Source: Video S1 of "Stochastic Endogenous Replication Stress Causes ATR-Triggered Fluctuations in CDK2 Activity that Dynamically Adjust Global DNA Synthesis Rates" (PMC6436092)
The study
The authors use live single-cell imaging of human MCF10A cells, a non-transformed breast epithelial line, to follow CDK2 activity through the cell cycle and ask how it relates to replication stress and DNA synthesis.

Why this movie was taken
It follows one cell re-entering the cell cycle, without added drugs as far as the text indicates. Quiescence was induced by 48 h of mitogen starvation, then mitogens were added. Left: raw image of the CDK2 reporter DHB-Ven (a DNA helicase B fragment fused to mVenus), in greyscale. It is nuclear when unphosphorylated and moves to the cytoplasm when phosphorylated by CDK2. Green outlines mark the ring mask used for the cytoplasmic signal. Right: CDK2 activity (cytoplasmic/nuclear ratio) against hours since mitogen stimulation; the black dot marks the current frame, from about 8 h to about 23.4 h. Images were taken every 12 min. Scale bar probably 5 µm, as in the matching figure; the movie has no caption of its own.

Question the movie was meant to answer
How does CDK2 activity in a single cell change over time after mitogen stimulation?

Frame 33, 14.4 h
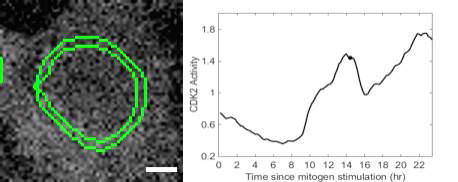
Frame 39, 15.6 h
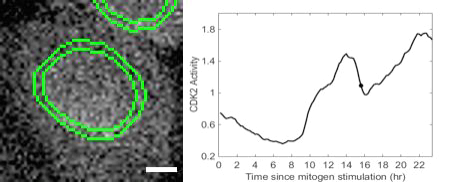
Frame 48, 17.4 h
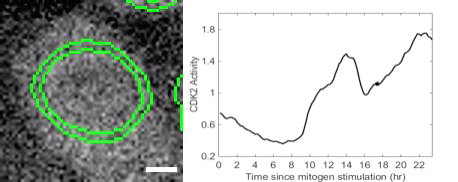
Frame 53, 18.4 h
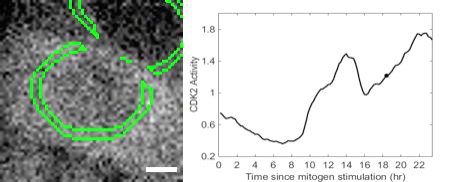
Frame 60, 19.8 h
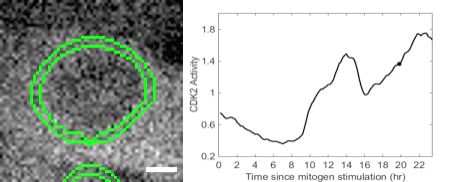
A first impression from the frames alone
CDK2 is braked at about 1.49, in two stages, but later passes that level with no similar fall. Seen: the ratio peaks near 1.49 at 14.0 h, slips and holds near 1.43-1.45 until about 14.8 h, then drops quickly to about 0.98 by 16.0-16.2 h while reporter refills an intact nucleus. It later crosses 1.49 near 20.4 h and climbs to about 1.74 without a comparable fall. The response therefore depends on history and not on the ratio alone. Inference: a delayed brake, such as ATR-Chk1/Wee1 restraint from stressed forks, may be available only in early replication. A one-off burst of stress or p21 is equally possible. The hold before the drop hints at a delay or threshold in the brake. The nucleus also shrinks during the fall, so its size may be exaggerated.

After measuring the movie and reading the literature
One mid-S-phase CDK2 dip, later not repeated
In the one human cell filmed, apparent activity of the cell-cycle kinase CDK2 falls by a third and recovers without a second large fall, but the paper already plots this dip, other cells in the paper turn at different levels, and the pause before the drop cannot be told from one smooth fall.

First the limits: this is 1 cell with 1 large fall, no S-phase or stress marker and no second movie. Cause, S-phase timing and repetition cannot be tested in it.

A cell released from quiescence switches CDK2 on, then loses about a third of its apparent CDK2 activity before climbing again. The first reader asked whether this brake depends on history, since the same ratio was later passed without a fall, and whether a hold before the drop reveals a delay.

The fall is seen. The plotted ratio goes from 1.49 near 14 h to 0.98 at 16 h, and a ratio rebuilt from the image follows it (r = 0.987). Nuclear reporter rises while the cytoplasm hardly changes. The nucleus shrinks 11-18%, yet integrated nuclear signal rises at every display offset tried, by 18-104%. The ratio crosses 1.49 again at 20.4 h; the only later fall above 0.05 is a 0.06 decline at the end.

The two-stage shape is not established. A single smooth fall fits the plot to 0.6%, below my 2.2% noise estimate. A ring-mean rebuild does show three flat points, but the nucleus is flat then and the step comes from dimming of the cytoplasm and surroundings. Fig. 1F, right, evidently the same cell, has a rounded top.

The paper plots this dip and cites this video for it. Its 3 example cells peak first at 1.8, 1.45 and 1.53, and 2 of 3 dip again, which argues against a fixed level or a general one-time brake. The authors focus below 1.3, citing noise and uncertain S/G2 timing.

The likeliest cause is chance replication stress acting through ATR, Chk1 and Wee1. Blocking them lifts the S-phase plateau and prevents the aphidicolin fall; large dips that recover appear in 2 of 6 untreated and 0 of 6 ATR-inhibited example traces. All this comes from other cells. Three measurements go against it: averaged fluctuations under ATR inhibitor meet the control at about 5.5-6 h after CDK2 rise, close to this dip at 5-7 h; the 34% fall exceeds the 22% mean fall after the highest aphidicolin dose; and recovery takes hours. Overshoot and relaxation, or p21, remain open.

The reporter reads cyclin E/CDK2 early and cyclin A with CDK2 and CDK1 later, so equal ratios are not equal states. A replication-linked brake released after S phase is already described (PMC6039720). What is left as new is only an untested threshold, delay or one-time brake. I score it low.

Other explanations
1. Early-S-only brake with threshold or delay (reader's inference): about 8%. For: 1 of 1 late crossing has no fall; population fluctuations decline by 7 h (Fig. 1G). Against: first peaks of the 3 Fig. 1F cells are 1.8, 1.45, 1.53, and 2 of 3 dip again, from 1.48 and 1.38; one smooth fall fits without a delay stage. Needed test, not runnable: many traces aligned to S onset.
2. Passive overshoot and relaxation of CDK2 after S entry, without fork stress: about 13%. For: slight hump in the quiescence-release median about 2.5 h after APC/C-Cdh1 inactivation; ATR inhibitor does not lower averaged fluctuations at about 5.5-6 h; 1 of 6 ATR-inhibited examples falls late. Against: plateau lifted by ATR/Chk1/Wee1 inhibitors. Needed test, not runnable: inhibitor added at the peak.
3. p21 or another stress burst: about 8%. For: no p21 reporter or p21-null cells shown. Against: ATM and DNA-PK inhibitors leave the plateau unchanged; neocarzinostatin causes no immediate fall.
4. Imaging, mask or nuclear-shape artefact as main cause of the fall: about 6%. For: outline area falls 11-18%; ring and surroundings dim at 14.2-14.8 h; the integrated rise is only 18% at an extreme display offset. Against: integrated nuclear signal rises at all 8 offsets tried; mCherry controls are quieter. For the short hold alone, noise or processing is preferred (about 65%).

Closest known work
Nearest: PMC6436092 (source, opened): same cell and dip, explained by ATR-triggered CDK2 suppression; no claim of a threshold, delay or one-time brake. Left as new: only those untested claims.
PMC6039720 (opened, passages): DNA replication, through CHK1 and p38, allows slow CDK2 build-up and restrains CDK1 and PLK1 until S phase is complete. Same: a brake tied to replication and released later. Differs: inhibitors and licensing loss; no spontaneous dip in the passages read.
PMC8007816 (opened, passages): CHK1 inhibition hyperactivates CDK2 in early S in sensitive lines. Differs: drugs, not spontaneous single-cell dips.
PMC8860095 (opened, passages): cyclin E overproduction gives heterogeneous CDK activity, underlicensing and replication stress; related setting only.
PMC7213986 (opened, passages): CDK4/6 and CDK2 reporters on quiescence exit; CDK2 described as rising gradually through G1, S and G2; different question.

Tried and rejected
Nuclear shrinkage as the whole cause: not favoured; integrated nuclear signal rises 18-104% across 8 display offsets, 46% at the fitted one.
Plot not matching images: rejected, r = 0.987.
Near-identical successive frames: none.
Hold as a distinct stage: not accepted; one sigmoid fits the plot to 0.6%, though a ring-mean rebuild shows a three-point flat stretch.
Fixed trigger near 1.49: not general; first peaks 1.8, 1.45, 1.53 in 3 cells.
First automated nuclear area at frames 50-56 (about 29,000 px2) was wrong because the outline is open there; replaced by a ray-based area.
Neighbours as further samples: only partly in frame.
A memory-based 'history' mechanism: cannot be tested with one late crossing.

